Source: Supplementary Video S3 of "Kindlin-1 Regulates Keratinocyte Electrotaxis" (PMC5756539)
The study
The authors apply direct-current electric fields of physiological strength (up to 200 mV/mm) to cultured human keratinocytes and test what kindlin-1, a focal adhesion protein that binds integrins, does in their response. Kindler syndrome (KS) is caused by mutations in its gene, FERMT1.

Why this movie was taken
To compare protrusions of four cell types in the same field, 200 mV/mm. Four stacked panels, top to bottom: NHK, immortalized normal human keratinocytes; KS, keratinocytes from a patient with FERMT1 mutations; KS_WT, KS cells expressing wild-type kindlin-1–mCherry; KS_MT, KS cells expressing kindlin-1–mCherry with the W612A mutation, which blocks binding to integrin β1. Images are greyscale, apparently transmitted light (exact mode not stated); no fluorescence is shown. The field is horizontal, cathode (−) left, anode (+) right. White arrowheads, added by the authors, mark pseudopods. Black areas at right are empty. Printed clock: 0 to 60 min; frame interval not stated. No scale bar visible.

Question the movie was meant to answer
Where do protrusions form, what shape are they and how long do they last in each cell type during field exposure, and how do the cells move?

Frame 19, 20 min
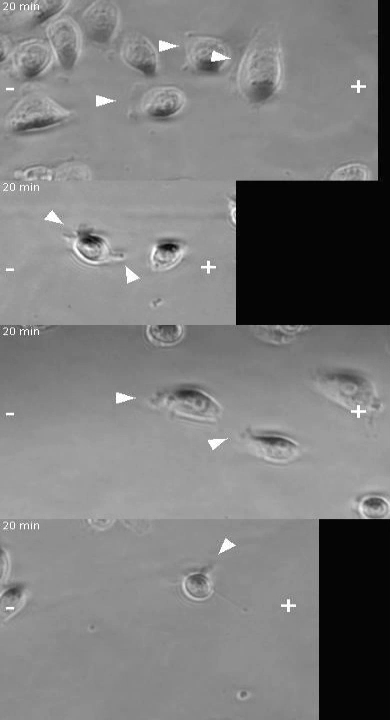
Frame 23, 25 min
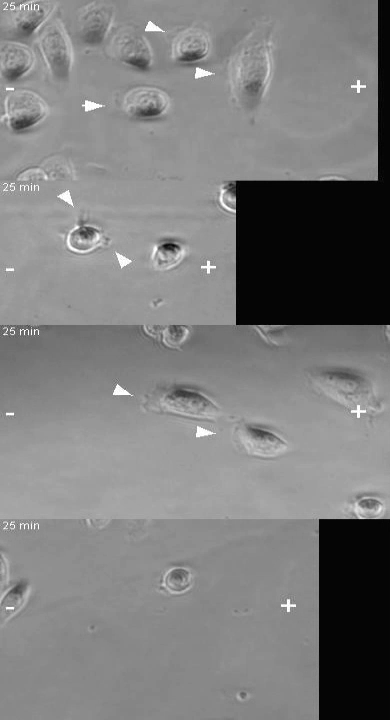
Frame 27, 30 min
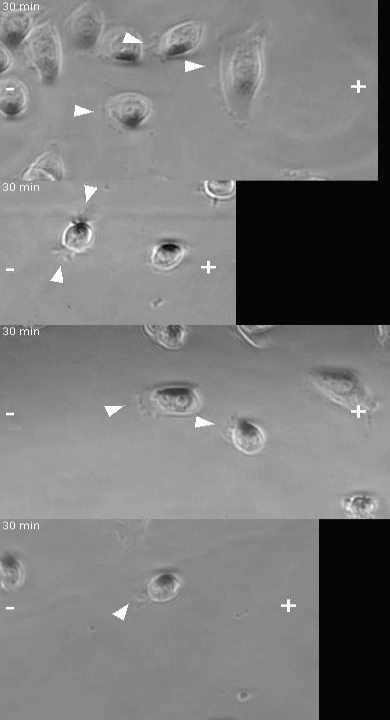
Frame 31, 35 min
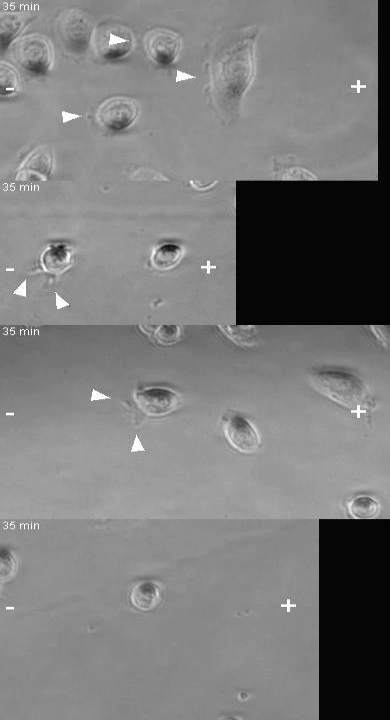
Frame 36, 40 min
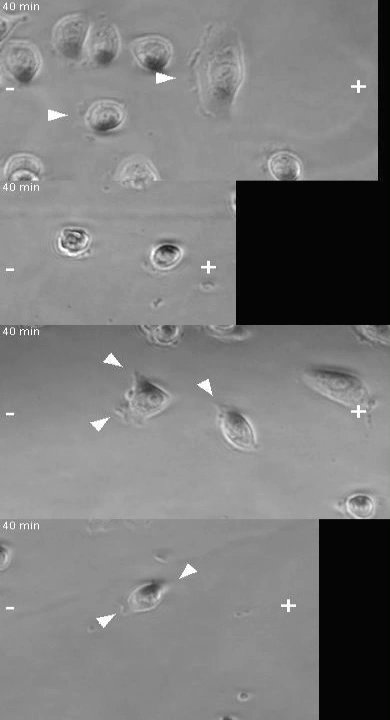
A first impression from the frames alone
Round W612A cell travels cathodally without a lasting front, in its fastest steps roughly as fast as normal cells. Seen: between 20 and 50 min the cell makes net cathodal progress of about two diameters. In most of the printed-time images it is round and carries at most one short process. By eye, its 20-35 min steps are about as large on screen as those of the normal cells, if the panels share a scale. Known: W612A blocks kindlin-1 binding to integrin β1, so weak traction is expected. Inference: directional bias may survive loss of this binding while protrusion stability does not. Possible routes are residual kindlin-2, other integrins or low-adhesion crawling. A loose particle also drifted cathodally around 45-50 min, so flow is a real alternative.

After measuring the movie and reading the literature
Mutant skin cell moves to cathode, then back
One skin cell whose kindlin-1 cannot bind β1 integrin moved toward the negative electrode for about half an hour, briefly as fast on screen as normal cells, then turned back; this fits the weak leftover bias the paper already plots, and one cell cannot show why it happens.

A keratinocyte whose kindlin-1 cannot bind β1 integrin should pull poorly on its substrate. One W612A cell in this movie (1 of 1 in transmitted light) nevertheless moved 75 px, about 2.3 diameters, toward the cathode between 20 and 50 min. In three steps (20-35 min) it averaged 17 px, against 8 to 15 px for three normal cells. The core observation holds in pixels; a shared physical scale could not be established.

The tests needed to name a cause cannot be run: no field-off, field-reversal or bead control exists for these cells. Within this cell, 9 of 12 steps are cathodal, with p of 0.03 or 0.075 depending on the tracker, and the best three-step run has p = 0.12. The chosen window also stops just before a 20 px return toward the anode. Over the hour the cell covers about 0.45 of normal displacement, close to the population ratio in Fig. 2c. It looks typical of its genotype.

Nor is it simply frontless. By eye, small cathodal-side processes occur in 4 of 7 images between 20 and 50 min. The sector measure supports three of these clearly, ties at 45 min, and also scores 35 min, when the cell looks round, so it is imperfect.

An anodal fibre disappears between 20 and 25 min as the cathodal steps lengthen. I tested whether release starts the run. Automatic tracking favours faster movement afterwards (p = 0.011); hand tracking does not (p = 0.12). The cell was already moving 14 px at 15-20 min, and mean cathodal movement is about the same before and after. That trigger is not established.

Flow remains possible. A loose particle jumped about 68 px cathodally at 40-45 min, when the cell moved 12 px. The cell's fastest phase was earlier and it later reversed, which argues against flow. In Video S2, 3 of 6 reliably tracked W612A cells moved clearly cathodally and 3 barely moved; the stationary ones may be attached and the fastest may be loose.

The source already plots residual bias: KS cells at 200 mV/mm have significant directedness (Fig. 1a) and W612A cells about 0.5 (Fig. 2a). Fig. 3d shows this cell, recentred. Fig. 5 weighs against the first reader's idea: blocking β1 reduces direction more than speed. Related work finds fast, poorly adherent kindlin-1-deficient keratinocytes (PMC3679067) and electrotaxis of weakly adherent blebbing cells (PMC4749172).

Residual, inefficient electrotaxis is the best account, at about 0.6. What is left as new is one cell's time course.

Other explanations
1. Chance stretch in a weakly biased walk: about 0.25. For: best-run p = 0.12, net p = 0.03-0.075, later reversal, wide Fig. 2d spread. Against: the population leans cathodally in Fig. 2d.

2. Bulk flow or electro-osmosis acting on a loose cell: about 0.1. For: loose particle jumped about 68 px cathodally at 40-45 min; the fastest S2 cell is dim and could be loose. Against: this cell moved only 12 px (hand) during that jump, was fastest earlier, and reversed. Stationary debris and stationary S2 cells may simply be attached, so they do not exclude flow. No beads or reversal.

3. Protrusion-independent amoeboid movement: about 0.04. For: rounded outline at 25-35 min. Against: cathodal-side processes in 4 of 7 images, no large bleb front.

4. Stage drift or splicing: <0.01.

5. Fibre release triggers the run (an add-on to the best explanation, not an alternative): weakly supported. For: fibre disappears in the interval where dx grows from 3-6 to 19 px; total speed after loss is higher (automatic permutation p = 0.011). Against: with hand centres p = 0.12; the cell already moved 14 px, mostly upward, at 15-20 min with the fibre present; mean cathodal dx before and after is nearly equal once reversals are included (-4.3 and -5.1 hand; -4.0 and -4.0 automatic). One event.

6. Unequal panel scales could spoil the speed comparison; not resolved.

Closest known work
Nearest: PMC5756539 (source, opened). Same cell and population: residual cathodal bias with unstable protrusions is plotted in Figs 1-4. Left as new: only the time course of one cell.

PMC3679067 (opened, passages): kindlin-1-deficient keratinocytes that retain kindlin-2 adhere and spread poorly yet move faster; a β1-binding-defective kindlin-1 does not rescue; rapid adhesion turnover. Same: weak β1 adhesion with quick movement. Differs: no field, other mutant and cell line.

PMC4749172 (opened, passages): weakly adherent blebbing WC256 cells electrotax robustly and migrate more efficiently than lamellipodial ones. Same: directed movement without lamellipodia. Differs: carcinoma line, no kindlin defect, stable blebs, 1-3 V/cm.

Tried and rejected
- Fibre release as the trigger: tested, not secure (p = 0.12 hand, 0.011 automatic; mean cathodal dx unchanged). Withdrawn as an explanation.
- Using static S2 neighbours as proof against flow: withdrawn, as they may be attached.
- Segmentation in a check merged arrowheads with the cell; replaced.
- S2 coloured-dot extraction failed and was not used. In a check magenta merged with red and green with blue; those two are excluded from the 6.
- Template at (124, 627) in a check was mistargeted.
- Scale match S2-S3 failed; Fig. 2e and 3 bars look inconsistent by eye with plotted speeds, so no µm values are given for this cell.
- Eight searches returned no kindlin-mutant electrotaxis paper other than the source; titles and abstracts only.

